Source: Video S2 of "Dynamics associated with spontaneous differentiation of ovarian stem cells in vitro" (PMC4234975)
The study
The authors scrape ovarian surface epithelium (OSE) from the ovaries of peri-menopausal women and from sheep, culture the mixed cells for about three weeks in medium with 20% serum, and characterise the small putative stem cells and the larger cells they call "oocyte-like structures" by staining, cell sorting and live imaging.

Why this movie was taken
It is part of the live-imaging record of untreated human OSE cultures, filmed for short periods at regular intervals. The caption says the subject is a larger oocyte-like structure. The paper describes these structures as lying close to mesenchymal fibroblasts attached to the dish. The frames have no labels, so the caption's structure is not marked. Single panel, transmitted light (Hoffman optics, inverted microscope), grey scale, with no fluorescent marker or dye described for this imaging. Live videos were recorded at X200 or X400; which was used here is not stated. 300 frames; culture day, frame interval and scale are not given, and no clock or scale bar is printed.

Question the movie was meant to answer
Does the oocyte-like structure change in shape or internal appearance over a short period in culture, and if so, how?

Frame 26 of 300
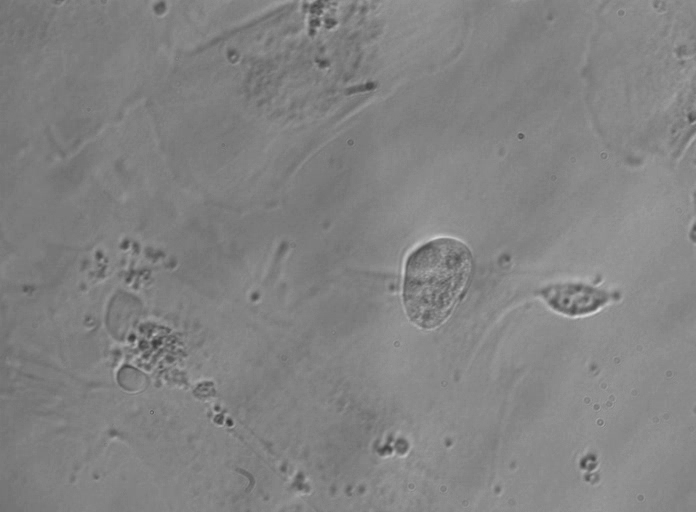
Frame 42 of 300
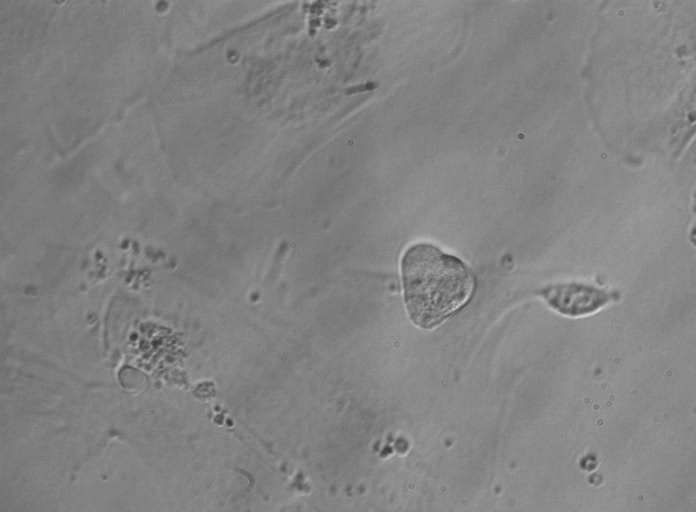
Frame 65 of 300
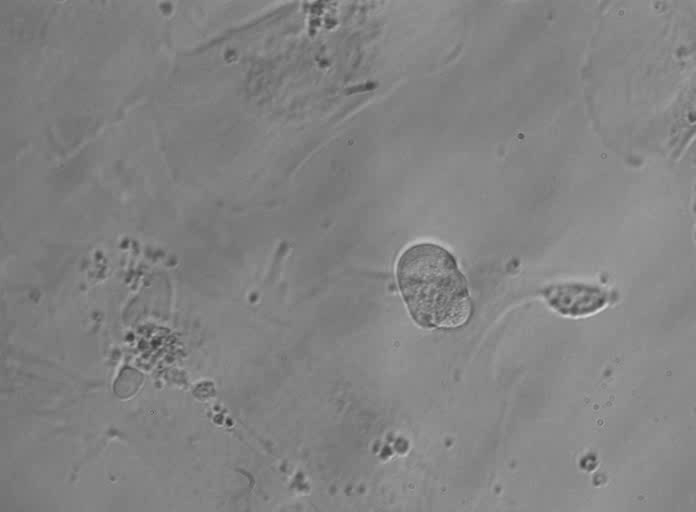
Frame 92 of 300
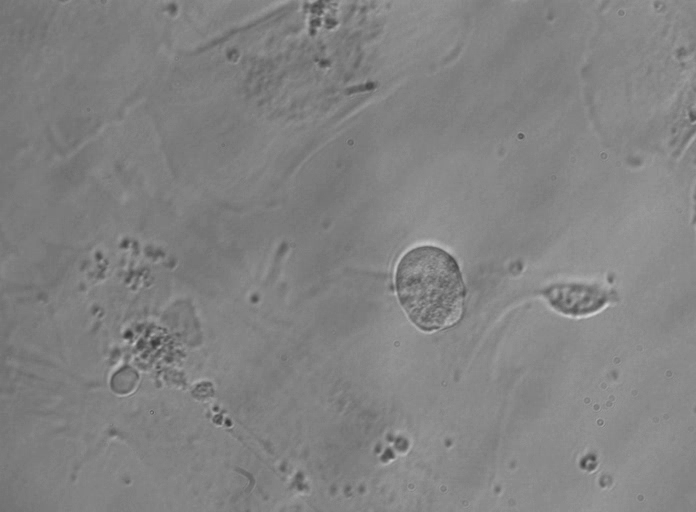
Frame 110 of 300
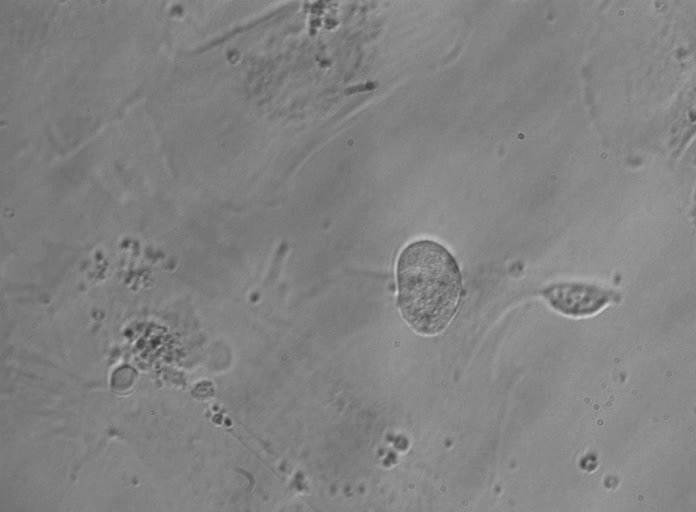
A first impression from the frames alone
Both large lobes start at the same shoulder, over a curved internal line. Seen: at 35 and again at 188-197 a finer-textured crescent swells outside a curved line at the same shoulder, above the flank where the fixed strand and dark spot meet the cell. The crescent grows quickly into a dome (26-52 and 188-214), while its later corner remnant shrinks slowly (about 65-110 and 223-274). Known: blebs form when membrane detaches from cortex or the cortex ruptures; expansion is usually faster than retraction. Inference: the line may be old cortex or a membrane fold, and this shoulder may be a preferred weak site. The fast-out, slow-back timing resembles a relaxation cycle. A fainter version of the line is already present at 1 and 146-154, so there may be a small precursor event before each main lobe.

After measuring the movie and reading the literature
A furrow swings back and forth, reshaping cell
In one rounded human ovary-surface cell, two big bulges start near the same shoulder, and before the second one a crease was seen to swing across the top, stop at that shoulder and then swing back as the new bulge filled behind it.

The main limit comes first: this is one unlabelled cell over less than two cycles, and the key sequence was seen from start to end once. No marker, inhibitor or longer record exists to test cause.

The large ovoid cell in Video S2 does open two upper-left lobes at the same shoulder, at frames 30-38 and 185-201, each outside a curved internal line. The line ends in a notch on the outline, so it is the inner part of a furrow and not a mark floating in the cell.

Tracking the notch corrects the reading. In 2 of 2 outward sweeps it runs clockwise over the top of the cell, at 1.5 and then 2.8 degrees per frame. Between them, in frames 118-160, it comes back at 1.0 degree per frame while the right-hand lobe rises. It then lies at the shoulder until about frame 181, and the next lobe opens there. The faint line at 146-154 is thus the returning furrow and not a small trial bleb. A second return is visible after 282 but could not be tracked. Not everything fits a clean oscillator: the two outward sweeps start 20 degrees apart, differ almost twofold in speed, and the whole image repeats only moderately (r 0.44 at 164 frames). A weak site where the furrow happens to stop, or chance, remains possible.

'Fast out, slow back' compared two different lobes. Within sectors, 2 of 2 lower-right bulges rise faster than they fall; other sectors are mixed or symmetric. Granules rock and end about 12 degrees from their start, unlike the steady rotation that the paper describes as cytoplasmic streaming.

For comparison, two cells in Video S1 carry large clear blebs, each new one opening beside the last. Neither shows a reversal, though 100 frames may be too short to see one. A third cell, at the left of Video S2, carries a lobe clockwise, and Fig. 6E-G shows a similar moving lobe. Travelling lobes therefore look ordinary in these cultures.

The nearest paper I opened attributes periodic protrusion of rounded cells to membrane-cortex folding; another shows that blebs prefer concave sites. What is left as possibly new is the furrow's reversal and the reuse of its resting place, in one cell. Whether the lobe is detached membrane or folded cortex, and whether the flank strand matters, is untested. Nothing here bears on whether this cell is an oocyte.

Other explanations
1. Fixed weak cortical site that blebs repeatedly (first reader): about 20%. For: same shoulder 2 of 2. Against: the furrow arrives there before the lobe (1 of 1 observable), other sectors bulge too. Not excluded: a weak site could also be where the furrow stops.
2. True membrane-off-cortex bleb with an actin scar as the nature of the line (compatible with the main account): about 30%. For: smoother crescent, old edge visible inside. Against: the line joins a notch and moves tens of degrees instead of fading in place. Cannot be told without markers.
3. Chance: two lobes at one shoulder out of few sites in two events: about 10%; n is too small to reject.
4. Two overlapping cells: about 5%. Against: line absent at 77-110 and granular contents shared.
5. Focus or optical effect: about 3%. Against: the outline is notched too and debris stays sharp.
6. Streaming inside a fixed outline (authors' term): about 5%. Against: outline deforms; no sustained rotation.
7. Physiological state is dying-cell blebbing: cannot tell; no viability marker.

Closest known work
PMC4807848 (opened) is the nearest: rounded, periodically protruding cells whose shape changes are attributed to membrane-cortex folding and unfolding; cites fibroblast shape oscillations (Salbreux 2007, Paluch 2005). Left as possibly new: tracked furrow reversal with the next lobe opening at its rest site, in a human ovarian-surface culture (one event).
PMC5532237 (opened): Dictyostelium blebs form preferentially from concave regions and leave an F-actin scar; this already makes opening at a concavity expected. Differs: small migratory blebs, no oscillation.
PMC9337749 (opened): bleb review, no match for circus, rotation or propagation. PMC2705188 (opened): matched only in its reference list. PMC3305346 (abstract): curvature waves in Dictyostelium. PMC4632591 (abstract): oscillatory blebbing. PMC1366569 (Paluch 2005): not available, so a published reversal there is not excluded. Circus movement of rounded embryonic cells is background knowledge; searches returned no paper on it.

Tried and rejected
Early outlines leaked or clipped the upper-right lobe at 165-190 and were not used for areas. First notch pickers locked onto the flank spot or the wrong concavity, giving meaningless positive slopes for the return; replaced by a ridge path with the bad zone masked. This choice was made after seeing the kymograph; the return direction was also read independently by eye in a check. Tracking of the second return failed. One-way whole-cell rotation rejected by flow. Precursor reading of 146-154 rejected. Polar kymograph of the left S2 cell only partly readable; its clockwise order is from the montage. No conversion to seconds or micrometres.

